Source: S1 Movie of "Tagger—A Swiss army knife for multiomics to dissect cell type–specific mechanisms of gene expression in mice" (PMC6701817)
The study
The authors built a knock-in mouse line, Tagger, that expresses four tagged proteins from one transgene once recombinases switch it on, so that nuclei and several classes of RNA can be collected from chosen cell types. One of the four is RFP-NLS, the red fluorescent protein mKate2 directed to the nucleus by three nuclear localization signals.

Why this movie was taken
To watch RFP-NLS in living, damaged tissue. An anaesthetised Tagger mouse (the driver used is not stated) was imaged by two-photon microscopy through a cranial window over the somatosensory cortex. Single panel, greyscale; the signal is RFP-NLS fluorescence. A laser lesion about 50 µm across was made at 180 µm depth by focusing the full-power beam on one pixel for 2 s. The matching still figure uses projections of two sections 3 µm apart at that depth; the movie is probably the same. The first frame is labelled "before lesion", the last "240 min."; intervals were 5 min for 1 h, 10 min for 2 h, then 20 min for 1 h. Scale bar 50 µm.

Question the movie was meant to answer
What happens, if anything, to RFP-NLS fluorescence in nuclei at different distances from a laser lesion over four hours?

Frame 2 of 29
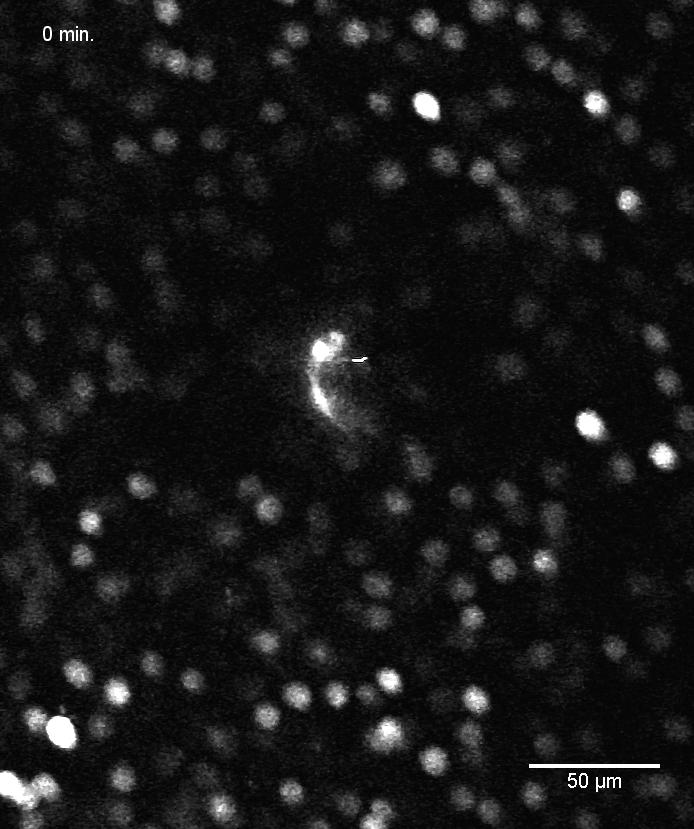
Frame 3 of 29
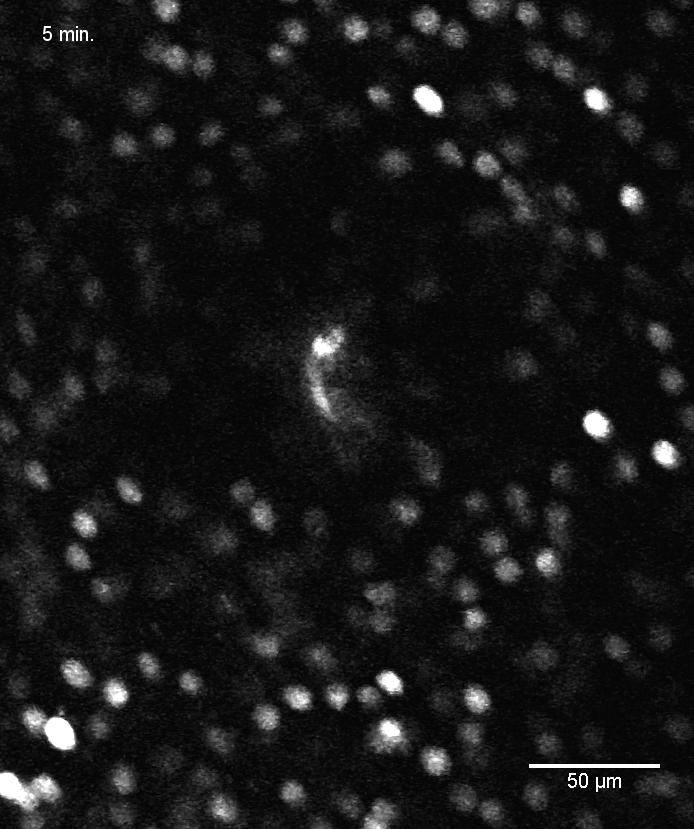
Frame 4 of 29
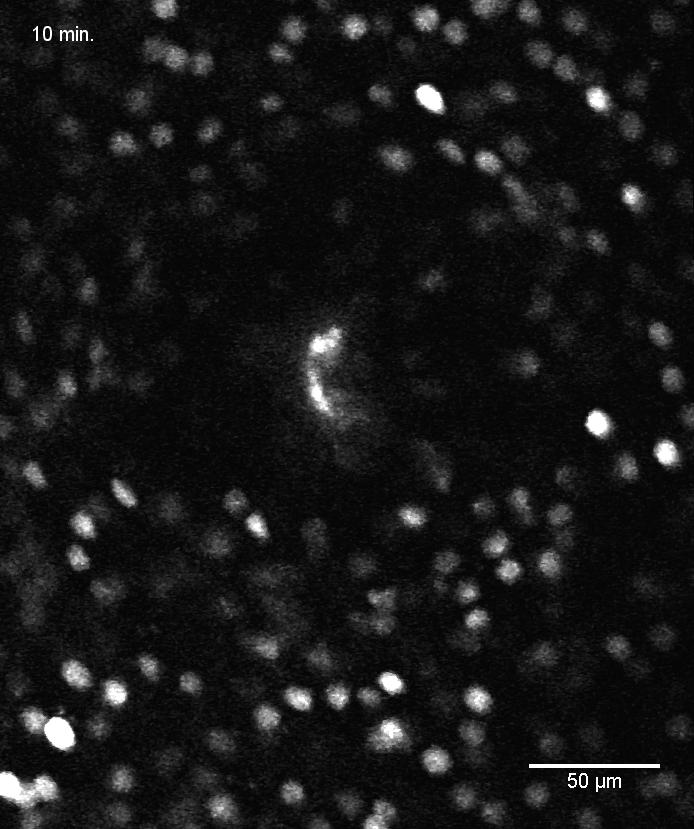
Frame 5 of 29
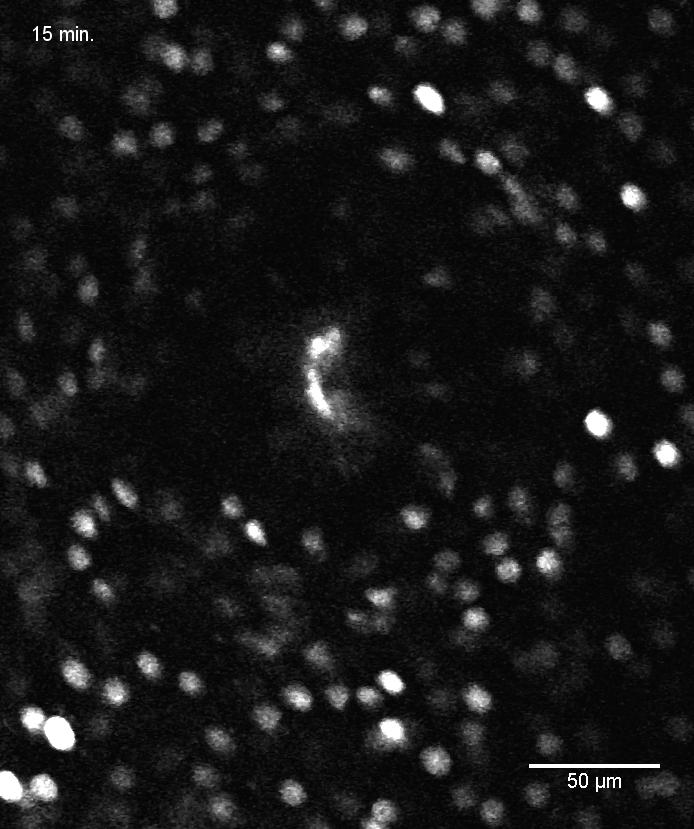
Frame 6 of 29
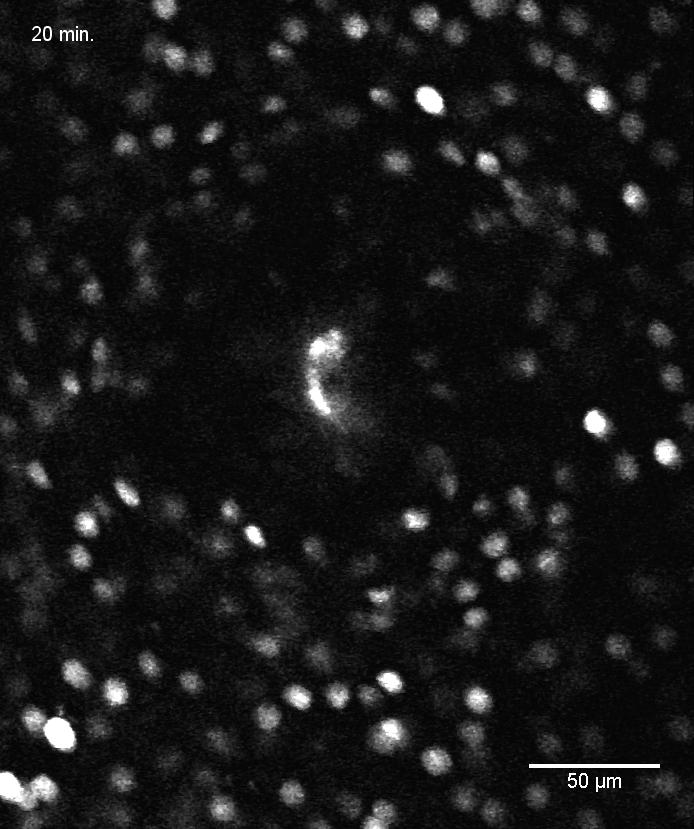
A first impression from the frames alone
Early nuclear condensation precedes different fates: break-up in one nucleus, broadening with signal kept in others. Seen: within about 10-40 min these nuclei become small, sharp and bright and stay so for over two hours. Later one becomes clumpy and loses about half of its 40-min signal, while two others widen and keep most of theirs. Known: nuclear condensation can be reversible or can precede death. Inference: condensation in the first minutes would then mark injury, not commitment to die, and the hours afterwards would be a decision period. Whether broadening is recovery or late swelling is open.

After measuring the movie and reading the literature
Compact nuclei near a brain wound loosen late
In one mouse with one laser wound, tissue was pushed outward and 3 of 7 measurable bright nerve-cell nuclei closest to the wound, after being compact, widened and dimmed late (one near 160 min, two at 220-240 min), which may be the same event at different times rather than different fates, but the movie ends too early to tell.

No death dye, chromatin label, full z-stack or later time point exists, so whether these nuclei condense, recover or die cannot be tested here. There is one lesion in one mouse.

What is seen. Two nuclei at the lower-left rim, 64-66 um from the core, were compact by 15-20 min (N1, N2); a third, N3, became compact gradually up to 180 min. N1 abruptly widened and became clumpy at 150-170 min. N2 and N3 widened and dimmed at 220-240 min, and N2 was then mottled. When 68 bright nuclei were scored the same way, N1 and N2 ranked first and second; N3 ranked fourth, level with a control 132 um away, so it is the weakest case. Of seven bright nuclei at 55-75 um, three changed clearly and one ambiguously. Distant nuclei kept their median size, so this is not a focus shift of the whole field.

What does not hold. N1's loss of 'about half' depends on aperture (0.70-0.93 of the 40-min signal), while distant nuclei fall to about 0.7. Against 130-150 min N1 loses more than N2 and N3 at small apertures and about as much as distant nuclei at large ones. Early compactness is also no clear mark of a later event: 12 of 16 compact nuclei did not clearly loosen, and some lie beyond 100 um.

My reading, at 0.5, is one late transition with different delays: area doubles and amplitude drops in all three, and N1 kept its signal early in its change as N2 and N3 do. The rival of truly different outcomes stays open, since N2 and N3 are seen changing for only two frames.

Separately, the wound pushes tissue outward by up to about 13 um. At 80-130 um nuclei turn side-on to it: 51 of 57 at 40 min, 17 of 44 before, 20 of 32 beyond 130 um. In the ring holding N1-N3 alignment is not significant (7 of 12, p=0.14), although squeezing should be strongest there. Squeezing thus explains shape farther out, and at most part of the compactness of N1 and N2.

The source shows N1's break-up in S3D as 'compartmentalization' and says most nuclei kept fluorescence. The nearest outside paper, PMC3197572, reports tissue push around a laser-made bleed using dendrites; reversible shrinkage and intact condensed nuclei are known in culture. What is left is the delay and its spread among a few rim nuclei: a small new case of known biology.

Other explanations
(1) First reader: reversible injury state followed by different fates (0.25). For: N2 and N3 keep their signal; most compact nuclei (12 of 16) do not loosen by 240 min; nuclear shrinkage is reversible in culture (PMC8910107). Against: N1 also kept signal in the early part of its change, and N2 becomes mottled, not smooth. Needs a death dye and 24-48 h.
(2) Passive squeezing only (0.1 for N1-N3). For: outward push; nuclei at 80-130 um flatten. Against: the model gives 12-18% area loss at 65 um, N1 and N2 are less than half of the pre-lesion median; no significant tangential alignment at 55-80 um although the model predicts it strongest there; outward motion continues while they broaden, so released pressure is not the cause. The model also under-predicts alignment at 90-115 um (-0.06 to -0.19 against -0.20 to -0.29).
(3) Focus or plane change (0.15 as main cause of late broadening). For: only two z sections, 3D push, N3 brightness varies from frame to frame, and control nuclei can reach 0.52 on the score. Against: N1's internal structure is new; N4-N6 and the median far nucleus keep their size (0.92-1.0).
(4) Overlap with another nucleus (0.05). A dim neighbour below N1 is present from the start.
Saturation prevents reading N2's texture before about 220 min.

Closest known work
PMC6701817 (source; opened by keyword, S3 Fig viewed): N1's break-up. Left as new: its timing against N2/N3, prior compaction, tissue push.
PMC3197572 (opened by keyword), nearest outside paper: two-photon imaging of a laser-made cortical microhemorrhage in mouse; compressed tissue and displaced dendrites, cross-correlation and a spherical model; dendrites begin to relax after a day. Same push; left as new: nuclear shape and late nuclear change.
PMC8910107 (opened): ethanol-treated PC12 cells; nuclear shrinkage within 30 min, reversible on washout. Culture, different injury.
PMC3599614 (opened): staurosporine-treated cultured neurons; condensed nuclei of 35-41% area still exclude propidium at 6 h; speaks against using compactness as proof of membrane failure.
PMC4635527 (opened): HL-1 cells; reversible chromatin compaction without significant nuclear volume change.
PMC12773780 (search result opening only): compression induces neuronal apoptosis.
Ten searches returned no in vivo series of cortical nuclei going from compact to loosened; absence in a title/abstract search is weak evidence.

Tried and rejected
Back-tracking all nuclei to frame 1 gave inconsistent area ratios (0.81 at 50-80 um but 1.44 at 80-100 and 0.79 at 100-130; late/pre 1.07 at 50-80 um), from identity errors; not used, and it does not support shrinkage. Matched half-max areas give 0.63 for near nuclei but from only 3 pairs, so general shrinkage of the rim is not claimed. First transition scan on area alone was noise-dominated (far nuclei up to 4.5-fold). Half-max score excluded N2, so it was repeated with saturation-aware fits for 68 nuclei, which weakened N3. N1 signal loss depends on aperture. First fit excluding saturated pixels was unreliable. No repeated frames; rigid drift is a few pixels.

